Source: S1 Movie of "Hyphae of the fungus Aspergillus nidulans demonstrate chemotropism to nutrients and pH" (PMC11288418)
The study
The authors built a Y-shaped microfluidic device to film how hyphae of the fungus Aspergillus nidulans grow when two media of different composition flow side by side without mixing. They use it to test responses to carbon sources, nitrogen sources and pH.

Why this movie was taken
It is the first test of the device with a carbon source. Minimal medium with 1% glucose flows in the upper layer (label + Glc) and medium with no carbon source in the lower layer (label - Glc). Spores were loaded through a separate inlet and caught in a trap of parallel 5-µm channels (left part of the view); hyphae leaving the trap can enter either layer in the 100-µm-wide main channel, which leads to the outlet. The strain is not named for this movie; presumably wild type. Transmitted-light greyscale images, no fluorescent marker shown; neighbouring fields are tiled, so brightness steps between tiles are not biological. 30 °C, one frame every 2 h, 18 h in total; clock at top left. Scale bar 100 µm. The boundary between the layers is not drawn in the frames seen.

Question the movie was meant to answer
How do hyphae grow and distribute over time between a layer with glucose and a layer without a carbon source?

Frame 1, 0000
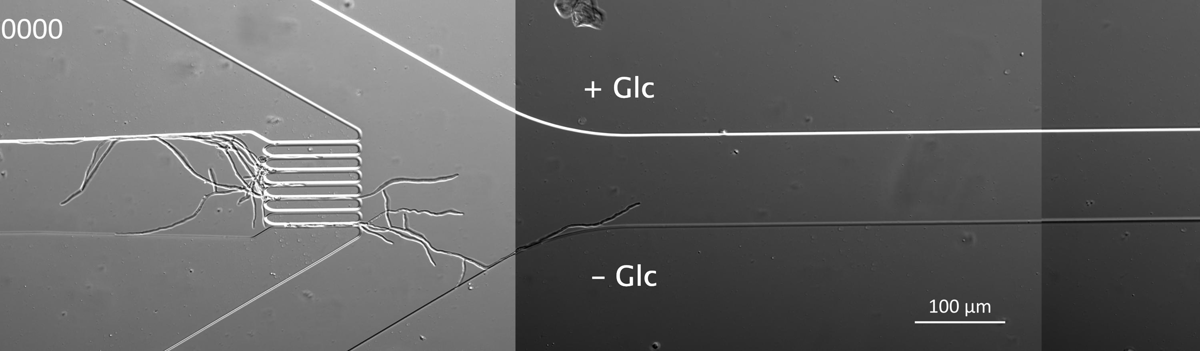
Aspergillus nidulans grows as a mycelium of tubular cells that lengthen only at their tips. Motors carry secretory vesicles along microtubules and actin to the apex, where they deliver membrane and wall-building enzymes while turgor expands the new wall. Behind the tip, septa divide the hypha but usually keep open pores, so well-fed compartments can in principle supply distant ones, and new tips arise as branches. Glucose taken up by membrane transporters provides both energy and wall precursors. Here the two streams mix only by diffusion, so neighbouring hyphae of one colony can meet feast or famine. The test is whether carbon sets how fast tips extend, where they branch, or which way they turn.

The spores have already germinated into a small branched mycelium. Hyphae thread the trap channels and also extend back into the spore inlet, where the close-up shows slender hyphae along the wall and out into the open. On the outlet side, several tips have entered the junction. The longest hypha reaches the wall on the no-carbon side and its tip lies just inside the main channel, still in its lower half. This early lead shows no preference for glucose; it probably reflects exit position, stored reserves and earlier feeding. One frame cannot show which tips are growing.

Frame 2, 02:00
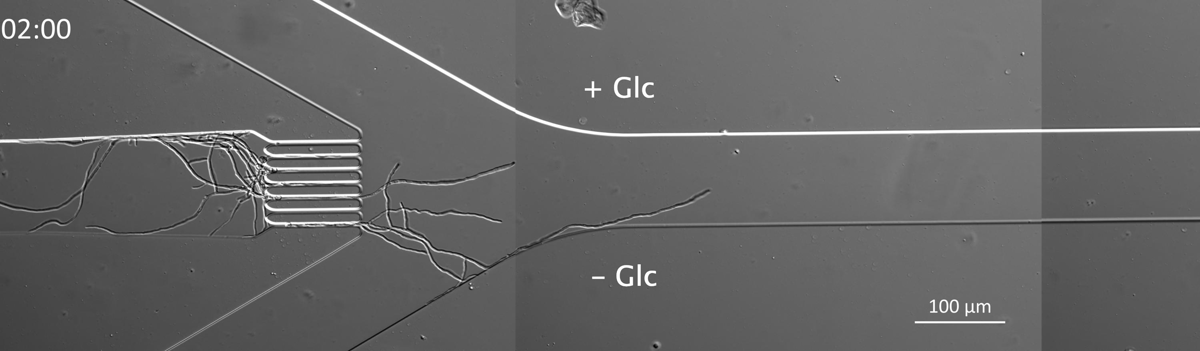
The mycelium is extending in every direction, so the lack of carbon outside has not yet stopped tips on the poor side. The leading hypha adds roughly 80 µm in 2 h, about 40 µm/h, while still in the lower half of the channel. Its tip points only gently toward glucose, much as before, so there is no sign of steering. The uppermost hypha leaving the trap gains about 60 µm and the one below it about 45 µm. In the no-carbon stream itself two short hyphae add 35–40 µm, and another creeps about 40 µm up the no-carbon inlet along its wall, against the flow. Stored reserves, supply from older compartments or diffusing glucose could pay for this, though glucose is least likely to reach that upstream tip. In *A. niger*, apical compartments cut off from their neighbours often keep growing, even with carbon limiting (PMC5519613).

Branching is also under way. A side branch that ended against the uppermost hypha has now crossed it and gained about 35 µm toward glucose, and stubs have emerged from hyphae along the inlet wall. Several inlet tips advance 35–85 µm away from both streams, so growth is not yet confined to the glucose layer.

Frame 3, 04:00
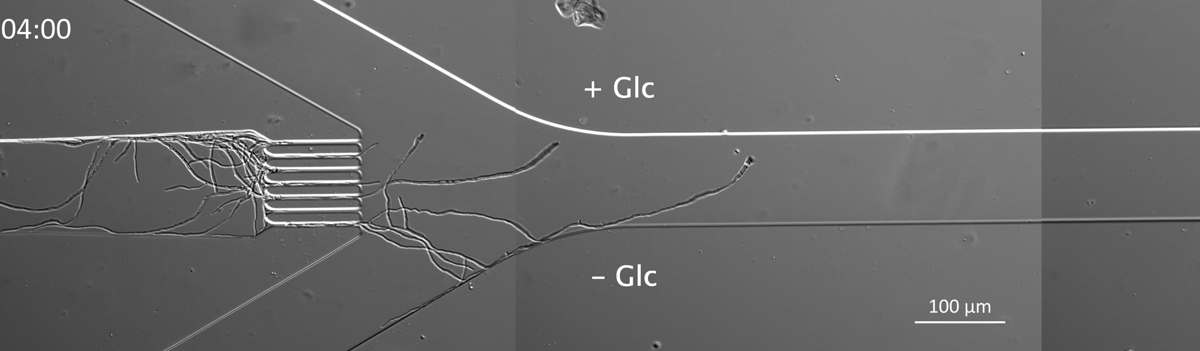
The leading hypha has now turned toward the glucose side, the first possible sign of steering. Its tip leaves the lower half of the main channel and crosses the midline at a steep angle, adding roughly 60 µm, less than in the previous interval. In tip growth, such a turn requires vesicle delivery to shift to one flank of the apex. A glucose gradient could bias that, but a hypha's own wandering or contact with the channel floor or roof could too. The uppermost hypha also curves toward glucose, gaining about 50 µm, and the side branch by the trap lengthens about 40 µm in that direction.

Other hyphae do the opposite. The one just below grows about 45 µm toward the no-carbon side until it meets the leader; fusion cannot be judged. Deep in the no-carbon stream, one tip gains about 55 µm toward the wall, and the hypha creeping up that inlet adds a similar length, still against the flow. Attraction to glucose is therefore not uniform, and tips without outside carbon still extend about as fast as those with it, probably on internal supply. The glucose-side tips look dark and blunt, perhaps swollen or out of focus. Branches keep extending in the spore inlet.

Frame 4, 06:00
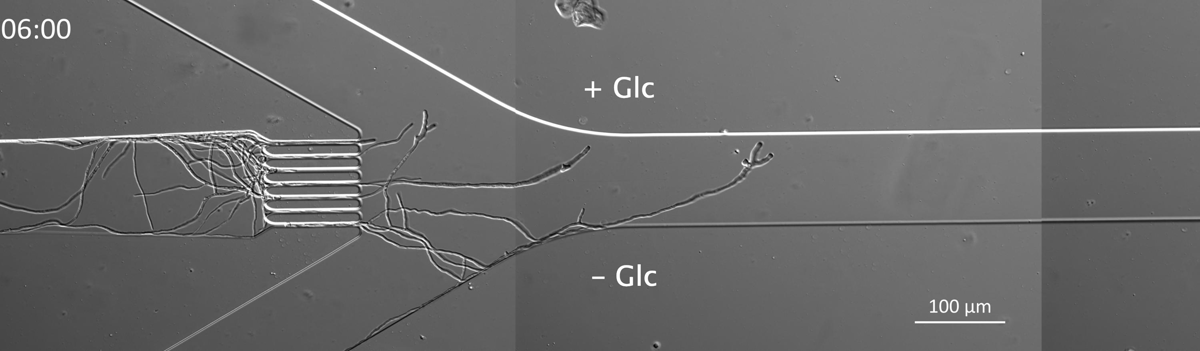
The tips that reached the glucose layer are now branching instead of extending as single leaders. The longest hypha pushes its front only about 20 µm beyond its old tip, against 60 µm before, but splits into a cluster of short arms. The hypha by the trap exit does the same: from near its former tip it makes two arms, about 15 and 30 µm long and wider than the thin hypha behind. This favours real widening over defocus for the blunt tips noted earlier. Richer feeding probably brings more vesicles than one apex can absorb, so new apices form. A stalled or stressed tip can also fork.

Polar extension has not stopped elsewhere. Two thin hyphae leaving the trap gain about 45 µm, one angling toward glucose, and another emerges from the uppermost channel. The uppermost hypha noted earlier extends about 35 µm with a thick end, its shaft probably displaced by flow. In carbon-free medium, the hypha climbing the no-carbon inlet gains at least 50 µm and leaves the view, and a spore-inlet branch grows about 55 µm, so lack of outside carbon still does not arrest every tip. A short side branch on the poorer side barely advances, for reasons the frames do not show, while a stub on the leader's older shaft lengthens.

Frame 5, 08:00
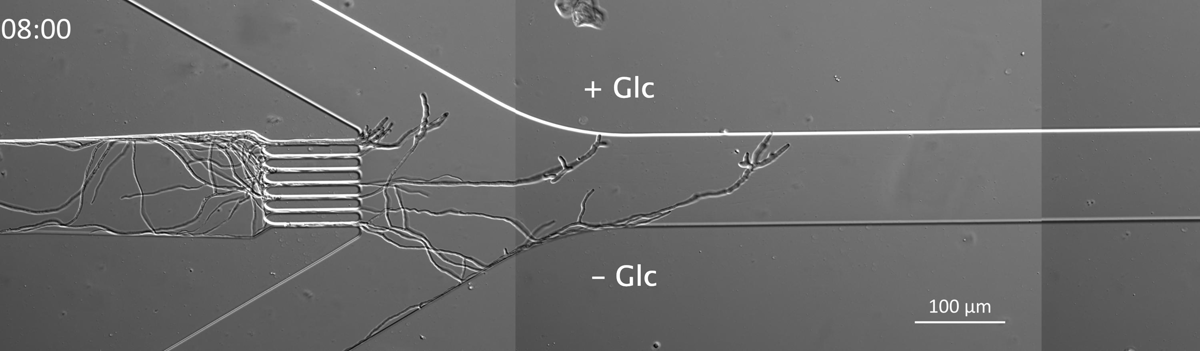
Glucose-side hyphae are now building many broad tips, so feeding seems to change their form more than their speed. At the uppermost trap channel, a single blunt tip has become a tuft of at least five short branches in 2 h, while its front moved only about 25 µm. The adjacent hypha, thin before, now has a wide shaft and reaches about 40 µm further, though a second hypha may lie alongside it. One arm of the forked hypha gains nearly 20 µm, and the two longest hyphae branch further as they near the glucose-side wall. Because these arms keep growing, and some fork in open fluid, stalling or wall contact is a weaker explanation. Surplus vesicles probably support the extra apices.

Thin hyphae persist at and below the midline: one gains about 45 µm, a new one angles toward the no-carbon side, another leaves the no-carbon-side wall for about 30 µm, and a slender companion now runs beside the leader's shaft. Low glucose therefore does not stop extension. In the spore inlet growth is slowing unevenly: one tip still gains about 30 µm and another about 15 µm, perhaps as local carbon or reserves run down.

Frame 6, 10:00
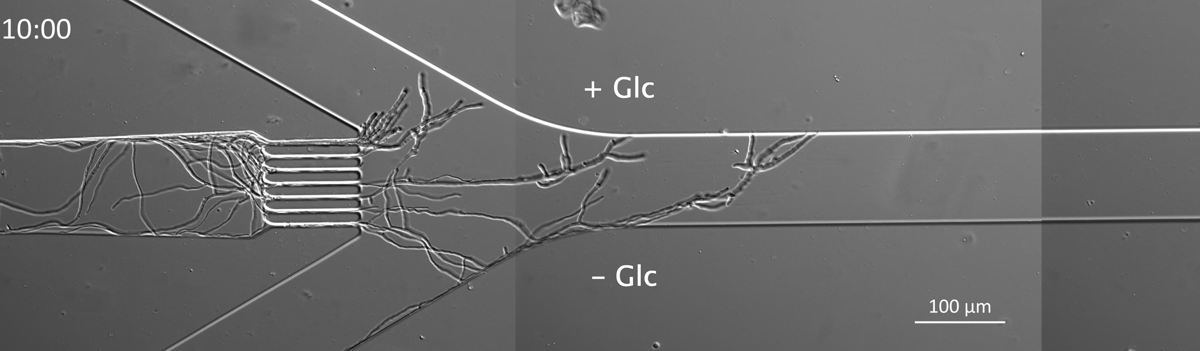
Hyphae now widen as they approach or enter the glucose side, which links the broad form to local supply rather than to wall contact. The clearest case is the side branch from the leader's older shaft. Thin at its tip two hours ago and just short of the midline, it has gained about 25 µm across it in open fluid, and its newest segment is roughly twice as wide. A neighbouring thin hypha extends about 60 µm, yet stays slender below the midline, so the wide form is not the faster one. Probably more vesicles arrive per unit length and the apex enlarges; slight defocus may exaggerate the width.

Wide arms near the glucose-side wall gain about 25–40 µm, and one bends along the wall on meeting it. The tuft by the trap lengthens by a similar amount. Broad arms also appear along the leader's shaft slightly below the midline; some are probably the slender companion hypha, whose tip lay just behind there two hours ago, perhaps now fed by diffusing glucose. Inlet tips slow to about 10–15 µm, and older hyphae in the no-carbon stream beside the trap barely change.

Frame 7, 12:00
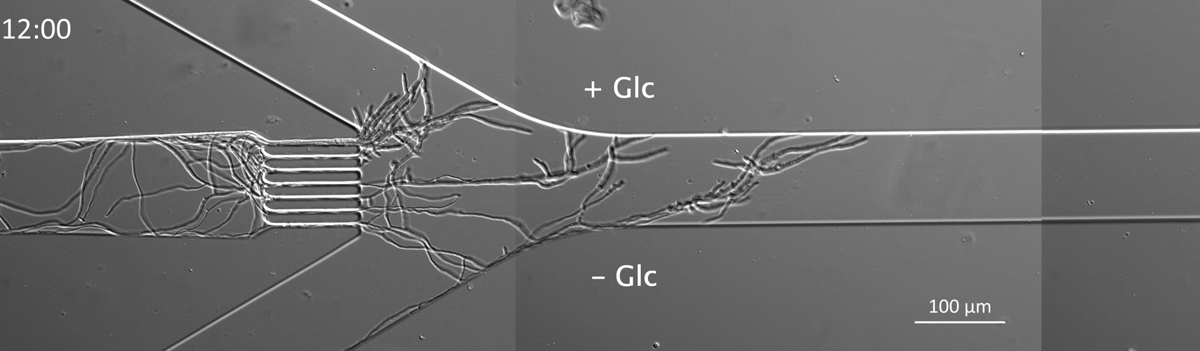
The mycelium is now putting most new biomass into the glucose layer. By the trap, the tuft has become a dense brush of longer arms with new laterals. Beside it, two broad hyphae reach the device wall, while a neighbouring arm runs about 65 µm downstream in open fluid. That weakens my earlier point that the broad form is not the faster one. Further along, the leader's front gains about 55 µm and many short arms now crowd its shaft around the midline. Glucose uptake there probably sustains enough vesicle traffic to drive many apices at once. Not all of them point toward glucose: one branch grows about 35 µm the other way, to the no-carbon-side wall, so feeding raises branching without fixing its direction.

Older hyphae in the no-carbon stream scarcely change, and inlet tips gain only about 10 µm, which fits carbon limitation and little rescue by fed compartments. One slender hypha near the midline has stopped, but another from a lower channel grows nearly 40 µm and curves up to its tip. This could be homing before fusion or a chance crossing; continuity cannot be judged.

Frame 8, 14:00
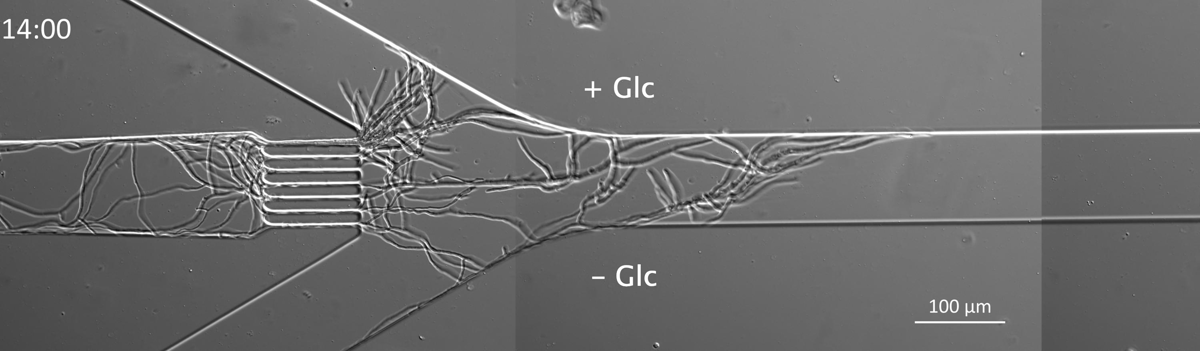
The glucose-fed mycelium is now filling its layer with branches, and tips there are advancing faster as well as multiplying. The downstream front gains about 70 µm along the glucose-side wall. A broad arm in open fluid extends well over 30 µm and branches, so I would drop my early idea that feeding changes form more than speed.

The leader's older shaft, still below the midline, has put out two arms in 2 h. They are about 40–50 µm long, cross the midline toward glucose and lean slightly upstream, so flow is not simply sweeping them along. Biased branch-site choice or tip steering could explain this, but a short branch nearby heads for the no-carbon wall. The once-slender side branch is now knobbly with stubs, as if fed compartments have activated new apices.

The trap-side brush spreads further, with some arms reaching upstream. The slender hypha that had curved up to an arrested tip has carried on about 20 µm past it, which favours a chance crossing over fusion. Hyphae in the no-carbon stream barely change, but a few short branches, up to about 20 µm, now sprout from old inlet hyphae. Recycled internal carbon, fed compartments or glucose seeping through the trap could pay for them.

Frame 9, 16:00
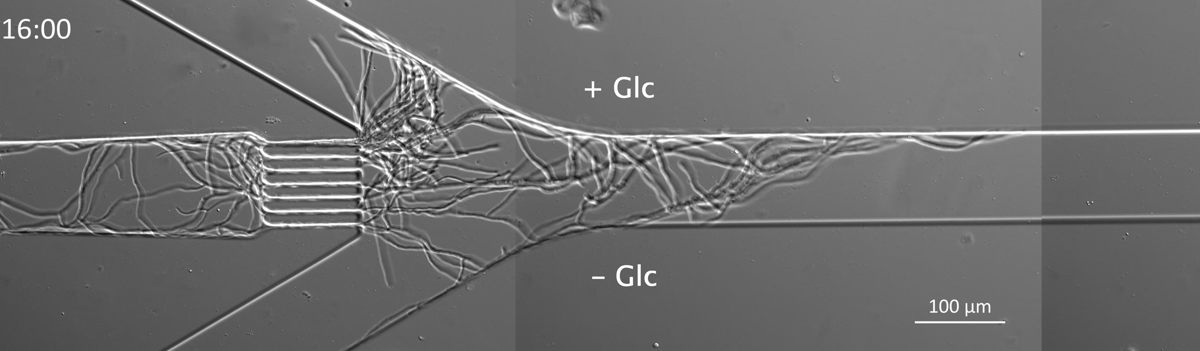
The glucose-fed mycelium is still accelerating: its front advances about 105 µm along the glucose-side wall, against 70 µm before. A longer fed region behind the tips probably sends them more vesicles. By the trap, straight arms reach 50 µm or more further up the glucose inlet, some in open fluid and others along the wall. This growth against the flow argues that drag does not set where the biomass goes. The two arms from the leader's older shaft now reach across toward the glucose side and merge into the tangle there, while midline arms gain about 50 µm.

Some growth breaks the pattern. A straight hypha about 60 µm long now points from the lowest trap channels into the no-carbon stream, where none was visible 2 h ago, and a slender one runs about 45 µm from the midline toward the no-carbon side. In the spore inlet, thin new branches reach up to about 30 µm. Fed compartments may be supplying these through septal pores, or starved ones may be recycling their own carbon, as *A. niger* does when it sends out thin secondary hyphae (PMC3527191). The straight hypha's origin is hidden. The older hyphae around them barely change.

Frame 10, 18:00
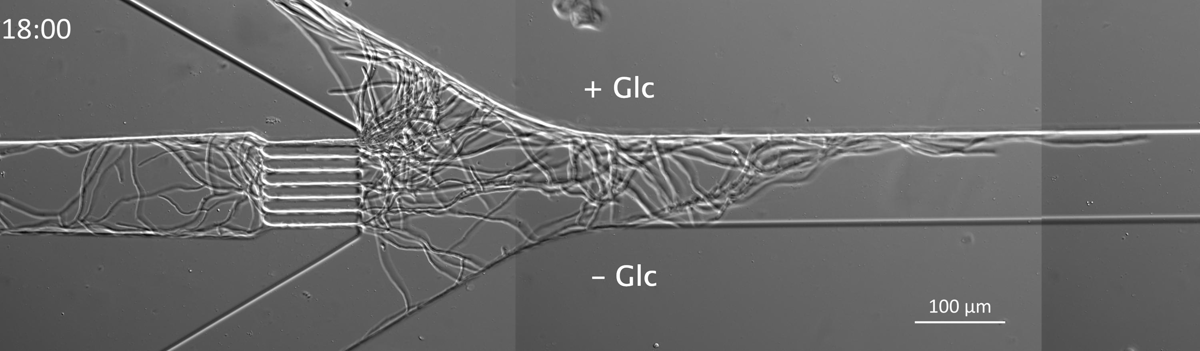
The mycelium ends with most of its biomass in the glucose layer, and fed tips are still gaining speed. The front advances about 140 µm along the glucose-side wall, roughly 70 µm/h. By the trap, one upstream arm grows at least 60 µm and leaves the view, as do several along the wall, while a broad new arm reaches about 75 µm from the brush into open fluid.

Yet many fed tips do not turn toward glucose. One hypha from the brush extends some 65 µm across the midline into the poorer half, and the slender midline hypha adds about 55 µm in that direction. Further downstream, several broader branches grow down, and at least two reach the no-carbon-side wall. The straight hypha in the no-carbon stream adds about 35 µm until it reaches the far wall. Most were probably built with carbon passed forward from fed compartments. The accumulation therefore fits local feeding, with more branching and faster extension, better than attraction alone; some steering remains possible. Thin branches in the spore inlet add about 20 µm, while the older hyphae there and in the no-carbon stream barely change but have not visibly lysed. Whether they are dormant or dead cannot be judged.

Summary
*Aspergillus nidulans* hyphae lengthen at their tips, where vesicles deliver membrane and wall-building enzymes; glucose supplies energy and wall precursors. At 0000 the young mycelium already spanned the trap, and its longest hypha lay on the no-carbon side. Until 04:00 slender tips extended everywhere, the leader at about 30–40 µm/h. One hypha climbed the no-carbon inlet against the flow at about 20–30 µm/h until it left the view at 06:00, probably on reserves or supply from older compartments. Tips that reached the glucose layer became broad and forked (06:00–08:00), while the leader's front slowed to about 20 µm per 2 h. From 10:00 to 14:00 branches multiplied there into a brush by the trap and a tangle downstream, while tips in the spore inlet slowed to 10–15 µm per 2 h and older no-carbon-side hyphae stood still. The front along the glucose-side wall then accelerated, gaining about 70, 105 and 140 µm in the intervals ending at 14:00, 16:00 and 18:00. Other arms grew upstream into the glucose inlet. Late on, several hyphae crossed into the poorer half, probably fed from behind, and thin new branches sprouted in the spore inlet.

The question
Hyphae initially grow on both sides at similar rates, but new biomass then accumulates in the glucose layer through more branching, wider hyphae and eventually faster tips. The movie answers the distribution question clearly: compare 04:00, when thin hyphae occupy both sides, with 10:00, 14:00 and 18:00. It answers why only partly. Turns and branches toward glucose (04:00, 14:00) allow some steering, but growth toward the no-carbon side (02:00–06:00, 12:00, 16:00–18:00) shows it is not uniform. Local feeding explains most of the pattern. This is one mycelium, the layer boundary is not drawn, and no swapped or uniform-glucose control is shown. In S3 Movie, with ammonium above and no nitrogen below, hyphae that began along the lower wall came to fill much of the lower half, so the device does not always push growth upward; starting position still matters.

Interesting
1. Tips broadened and forked before the front accelerated (06:00–14:00). Hyphae entering glucose in S2 Movie, where glycerol was present in both layers, stayed slender and ran on as long leaders, so glucose alone may not cause the broad form; feeding after carbon shortage might. Vesicle supply may first exceed what one apex can absorb, with fast extension requiring a longer fed region. The sequence is fairly clear, the mechanism a guess. Image tagged secretory vesicles and the Spitzenkörper every few minutes during a switch to glucose, with and without prior starvation.

2. A hypha from the lowest trap channels appeared in the no-carbon stream at 16:00 and reached the far wall by 18:00, while older neighbours stayed still. Fed compartments may support only some hyphae, perhaps depending on septal-pore state or fusion. Confidence is low because its origin is hidden. Follow a fluorescent glucose analogue or labelled cytoplasm, and sever the connection with a laser.

3. Older poor-side and inlet hyphae stopped without visible lysis, yet thin new branches grew from the inlet mycelium at 14:00–18:00. In starved *A. niger*, thin secondary hyphae grow on carbon recycled from older compartments, which empty but keep their walls (PMC3527191). That could be happening here, as could supply through the trap. The arrest is clear, the cause unknown. Add a viability dye and an autophagy reporter, then switch glucose into that stream and ask whether old tips resume or new branches form.

